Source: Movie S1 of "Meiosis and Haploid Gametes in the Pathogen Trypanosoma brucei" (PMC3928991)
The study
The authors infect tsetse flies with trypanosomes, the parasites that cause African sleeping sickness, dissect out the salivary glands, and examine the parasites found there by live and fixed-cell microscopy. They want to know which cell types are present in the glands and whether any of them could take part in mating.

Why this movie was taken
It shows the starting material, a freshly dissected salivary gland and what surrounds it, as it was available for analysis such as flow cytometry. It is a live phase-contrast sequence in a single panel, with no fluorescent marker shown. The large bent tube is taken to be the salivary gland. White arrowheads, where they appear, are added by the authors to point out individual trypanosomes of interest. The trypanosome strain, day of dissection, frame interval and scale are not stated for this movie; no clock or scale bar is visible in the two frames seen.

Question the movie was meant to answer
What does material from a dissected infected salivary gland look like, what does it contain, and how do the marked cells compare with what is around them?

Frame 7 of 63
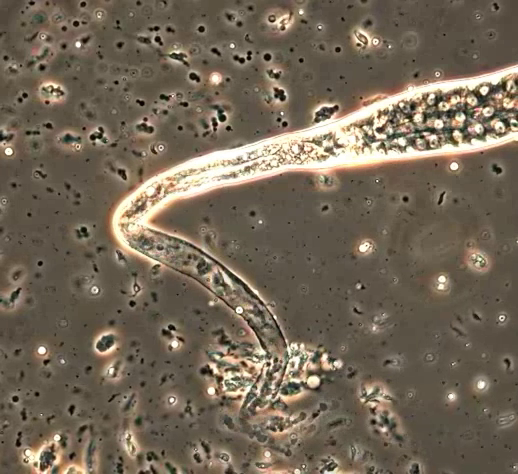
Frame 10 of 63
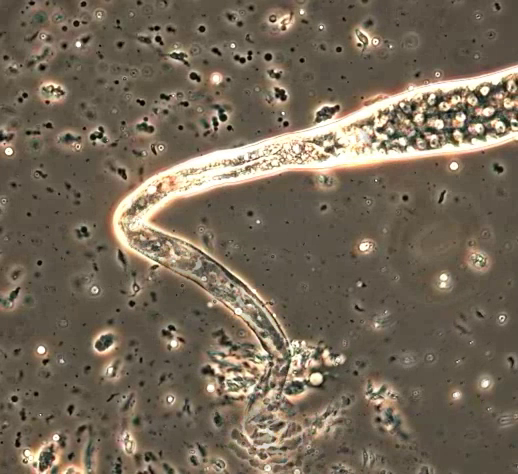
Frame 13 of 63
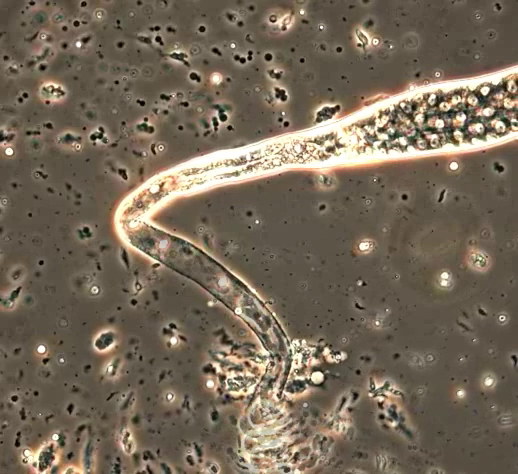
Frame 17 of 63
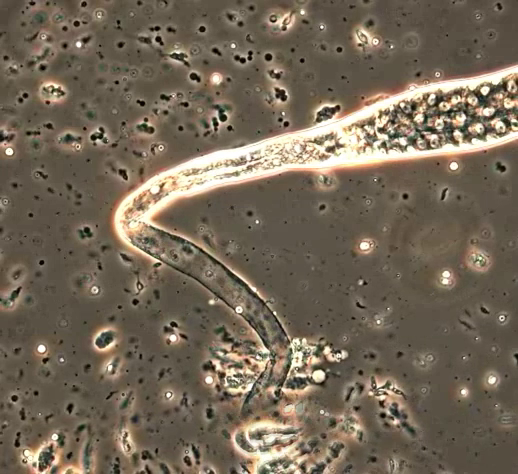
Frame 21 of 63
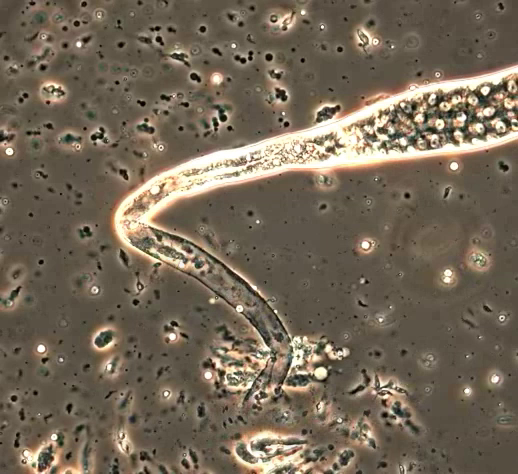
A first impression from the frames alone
The isolated gland appears to pump: a slide travels from the wide end to the bend and coincides with discharge. Seen: the secretory tissue slides toward the bend, earlier at the wide end than at the neck, and the neck swells slightly with the first and last discharges. Weaker slides accompany the packets in between, and background bodies do not share the motion. Known: a muscle sheath covers the secretory part in a related tsetse [PMC4725261]. Inference: rhythmic contraction outlasts dissection and actively ejects parasites with saliva. If so, cells recovered from spilled saliva reflect what the pump has released so far and are not an unbiased sample of the gland.

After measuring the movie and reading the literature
Dissected tsetse salivary gland moves in travelling waves
In one movie of a cut-out tsetse salivary gland, all six sliding movements of its wall run from the wide part towards the duct, as a muscular wave would, but whether these waves push the parasites out is not shown.

A tsetse fly injects trypanosomes with its saliva, so how the gland empties matters. The first reader proposed that the isolated gland pumps parasites out. I find good evidence for a travelling wave in the gland wall, but not for the pumping.

The test that failed comes first. If the waves eject parasites, packets in the duct should follow them. A general measure of change in the duct showed no relation. Dark particles did rise with the six slides taken together (p 0.02-0.05), but with only the four middle slides the link is not significant at any of three strip widths (p 0.16-0.27), and the correlation disappears in frames 12-57. It rests largely on the last burst. Packets at frames 21-28 pass without a comparable slide. By eye, bursts do accompany some slides, as at frames 18 and 61-63. Swelling of the neck is weak and intervals are irregular, so 'rhythmic' is not supported.

The slide itself is real. In all six slides, in this one gland, the wide part moves first and the neck later, by 0.7-1.2 frames per 100 pixels. The lags persist without the large first and last events. In three slides clearly, and one marginally, upstream tissue moves forward while the neck still moves back, so the gland shortens between them; slides 1 and 5 do not show this. Floating debris does not take part in four of five boxes and barely in the fifth; two bodies stuck to the gland do. About every third frame is blended, which cannot create an order along the gland.

The best explanation is a travelling contraction of muscle that outlasts dissection (about 80%). The movement is seen; muscle as its cause is inferred. In Glossina pallidipes a muscle layer with serotonin nerves covers this secretory region and is presumed to push saliva forward. In the bug Rhodnius, gland muscles are credited with contraction and saliva release. What is left as new is a live example in one tsetse gland. A pull from the part of the gland out of view remains possible, and leakage under pressure may explain much of the discharge.

The source paper reports the spilling but not the movement, in the passages, supplement text and Figures 1 and 2 that I examined. Its glands were agitated before cells were collected, so a sampling bias set by the pump is untested and weakened. Movie S5 cannot test the wave. Whole glands filmed with lumen tracers, with and without calcium or a muscle blocker, would decide both questions.

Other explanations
1. Drift, coverslip or fluid flow: drift is real, smooth and strongest near the mouth debris, but 4 of 5 free boxes do not share the slides, and order is the same 6 of 6 times. About 4%.
2. Passive pull or push from the gland out of view or from handling: could account for slides 1 and 5, where no opposed motion was found; less likely for 35, 40-41 and 59. About 11%.
3. Elastic recoil when a plug leaves the open end: should start at the open end; the order is opposite. About 4%.
4. Passive leak under residual pressure as the cause of discharge (not of the slides): fits packets at 21-28, the decline towards frame 60 and the failed coincidence test. About 50% as main cause; not excluded.
5. Parasite swimming moving the wall: stuck bodies outside move with the wall in an ordered way; about 1%.
6. Frame blending: acts on the whole picture at once, so cannot give the order.

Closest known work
Nearest, PMC4725261 (opened): G. pallidipes secretory region has a muscle sheath with serotonin nerves; muscles 'presumed' to dispense saliva. Same organ in a related tsetse and same proposed function; fixed tissue. Left as new here: live, ordered travelling movement in one isolated, infected gland.
PMC8205540 (opened): Rhodnius prolixus gland muscles said to contract and release saliva; cites Orchard and te Brugge 2002 on gland contractions (not opened). Same kind of mechanism, different insect.
PMC5489154 (search result only): muscles in stink bug salivary glands.
PMC2880569, PMC5123318, PMC1899512, PMC7007551 (keyword checks only): no match. PMC4553466: no relevant match. My eight searches found no live record in tsetse; closed and older literature was out of reach.

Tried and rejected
Phase correlation stopped on a library error; template matching used instead. Slide-locked discharge: none by general change; the first dark-particle strip covered only about +/-4 px of the duct, so I repeated it at +/-9 and +/-14 px, and the four middle slides stayed non-significant. Strict rhythm: rejected. Every packet pumped: rejected for 21-28. Widening of the wide part at 63 discarded because its edge trace fails. Opposed motion in every slide: rejected, 3 clear and 1 marginal of 6. Movie S5 as a repeat: rejected. Biased sampling by the pump: untested, and weakened by agitation of the glands.

